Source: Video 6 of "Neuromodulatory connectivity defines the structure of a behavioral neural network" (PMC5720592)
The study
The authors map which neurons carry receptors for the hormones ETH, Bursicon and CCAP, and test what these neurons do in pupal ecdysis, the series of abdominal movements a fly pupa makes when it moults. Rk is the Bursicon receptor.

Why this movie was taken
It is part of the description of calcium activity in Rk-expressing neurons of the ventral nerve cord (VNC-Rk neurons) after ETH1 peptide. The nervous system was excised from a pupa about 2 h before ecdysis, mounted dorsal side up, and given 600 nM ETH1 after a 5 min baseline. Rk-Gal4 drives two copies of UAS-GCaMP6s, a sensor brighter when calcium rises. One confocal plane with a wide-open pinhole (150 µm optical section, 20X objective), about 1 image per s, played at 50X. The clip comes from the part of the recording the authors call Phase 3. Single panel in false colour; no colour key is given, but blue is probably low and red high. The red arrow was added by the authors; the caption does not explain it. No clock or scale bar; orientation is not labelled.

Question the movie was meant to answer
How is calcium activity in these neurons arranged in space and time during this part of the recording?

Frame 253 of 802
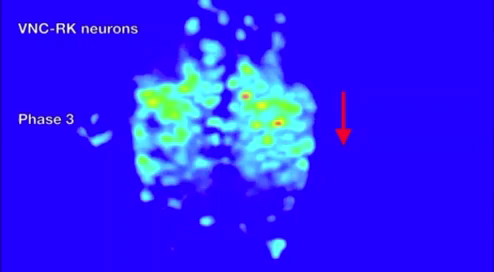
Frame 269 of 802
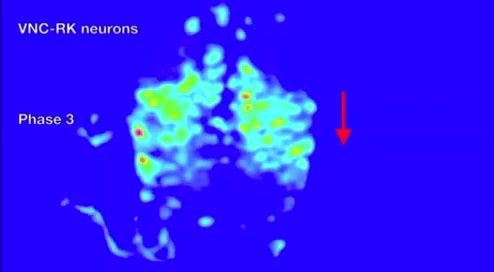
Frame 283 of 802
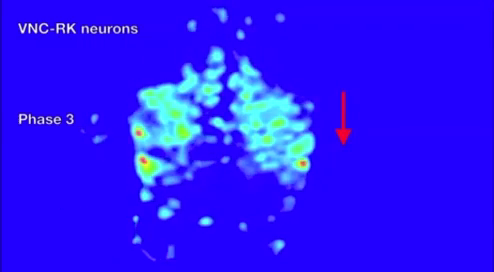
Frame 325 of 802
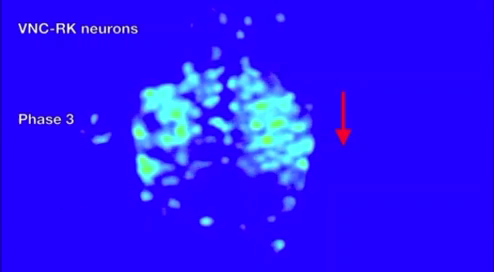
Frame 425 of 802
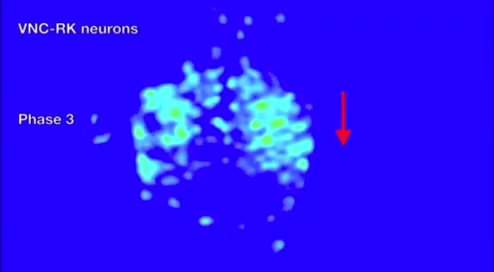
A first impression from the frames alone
A profile past the far end fires with the tail-end surge, out of place for a simple travelling wave. A wave running along the arrow predicts that structures beyond the far end brighten last. This profile is instead enlarged and brightest at 252, 453-458 and 633-649, with the tail-end surge, and is smaller at 269-283 and 477-481 when farther lateral cells become active. It is also large in frame 1, which resembles 649. It may belong to a tail-end neuron with a long axon, or to a far-end cell that receives the tail-end command directly. Either would mean that position does not predict phase for every Rk element, and that a long-range signal reaches the far end early.

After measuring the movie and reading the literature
A rear-end spot fires with front-end bursts
In one fly pupa's isolated nerve cord, a spot behind the rear of the main cell mass brightened with each of three big front-end bursts, 16-34 movie frames before the rear side cells, though it also fired at other times.

Rk neurons help pattern pupal ecdysis, and the authors present this Phase 3 clip as activity travelling from front to back. The first reader saw an isolated profile at the far end brighten with the opening surge, not last.

That timing is there in 3 of 3 surges. Front cells reach half-rise at 251, 451 and 631 and the profile's lower tip at 249, 451 and 631. Rear lateral right cells follow at 283, 473 and 647, rear lateral left at 271, 475 and 655. Tissue shift is 0.1 px or less, there is no ring glow, and the raw green channel agrees. Possible compression steps blur two of the three onsets.

The description needs three corrections. The surge is at the front: the brain is at the top in the wholemounts. The profile is not surge-only: 3 of its 9 clear peaks and 3 of its tip's 5 rises come with a front surge. And it looks composite: its body rises about equally at surges and at 219, 303 and 373, whereas the tip rises 1.9-2.4 and 0.1-0.3.

Video 5 limits the explanation. There body and tip rise together in 16 of 16 tip rises, 15 of them with rear lateral right activity. The profile rises within 6 frames of those cells in 14 of 15 events; in the exception, when the front also rises, it leads by 14 frames. So the profile may belong to a right-side group that is recruited early in strong, more bilateral events. Two overlapping elements fit best (about 50%), one cell with unequal compartments is next (about 30%). A 150 µm section, false colour and one preparation cannot separate them. A long-range command was not tested and no fibre was seen.

The whole clip mixes a near-synchronous surge with late elements: 42 of 73 profiles rise within 4 frames of surge onset, but only 3 of the 15 farthest to the rear do, and lag still increases weakly with position (Spearman 0.36). The authors' wave is thus partly supported.

I found no account of this profile in the passages and figures read, which include every figure whose caption concerns Rk calcium signals. The nearest work, on pupal muscles, already reports anterior and posterior contraction together in P3; larval recordings show cells off the wave phase and synchronous multi-segment activity. What remains is one profile in one preparation. Depth-resolved traces in several preparations would decide.

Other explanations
- One cell whose body and process differ in threshold or input: about 30%. For: they move together in 16 of 16 Video 5 tip rises. Against: 3 of 8 Video 6 body rises have almost no tip rise although the body rises as much.
- A front cell whose axon or terminal is seen at the rear (the first reader's first option, orientation corrected): about 7%. For: 3 of 3 surges, r=0.89 with the front. Against: no fibre seen; 2 of 5 Video 6 tip rises lack front activity; in Video 5 P follows the right rear lateral cells (0.84), not the front (0.27 at zero lag).
- Scattered light, defocus or movement: about 8%. Against: no ring glow, shift 0.1 px or less, neighbouring spots do not brighten equally. Light from another depth is not excluded with a 150 µm section.
- Compression or display: about 5%. Steps fall near 2 of 3 onsets; the third is free of them.
- P lags like the rear lateral cells (the stated refutation): came out against, 3 of 3 surges.

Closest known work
Nearest: PMC8331185 (passages opened), pupal muscle imaging. In P3 the Crunch combines posterior ventral with anterior dorsal contraction within movement blocks of overall A-to-P flow. Same: front and rear active together in a broadly front-to-back phase. Differs: muscles, not Rk neurons.
- PMC5720592 (source; passages opened): the wave is stated; this profile is not described in what was read.
- PMC10409504 (passages opened): larval A31c and A26f interneurons fire synchronously across segments between waves. Differs: larva, identified cells.
- PMC4918770 (passages opened): in larval fictive backward waves 68% of sampled VNC cells peak with locomotor waves, 24% after, 7% twice. Differs: larva, crawling.
- PMC4637366 (passages opened): isolated larval CNS with waves and synchronous distal-segment activity.
- PMC8716061 (passages opened): CCAP cells and motoneurons in pupal ecdysis; no Rk profile in those passages.
Left as new: one Rk profile at the rear that joins three Phase 3 surges early, in one preparation.

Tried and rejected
- "The tip fires only with the front surge": rejected, 3 of 5 in Video 6, and in Video 5 it follows the right side.
- Whole P as one uniform signal: rejected in Video 6; not rejected in Video 5.
- "The lead over rear lateral cells occurs in Video 6 only": withdrawn; one Video 5 event also has a 14-frame lead.
- Movement, ring glow, saturation: not supported.
- Compression steps: caution for 2 of 3 onsets.
- Frame 1 as a copy of 649: best later match is 653 at r=0.965, a similar state, not a copy.
- No travelling component at all: rejected (Spearman 0.36 and late rear profiles).
- Residual body signal against rear lateral right: weak (best 0.31), so the body's partner in Video 6 is unclear. P rises at 303, 20 frames after rear lateral right, and at 369, 6 frames after.
- Time in seconds: not given, as playback rate was not read from the file.

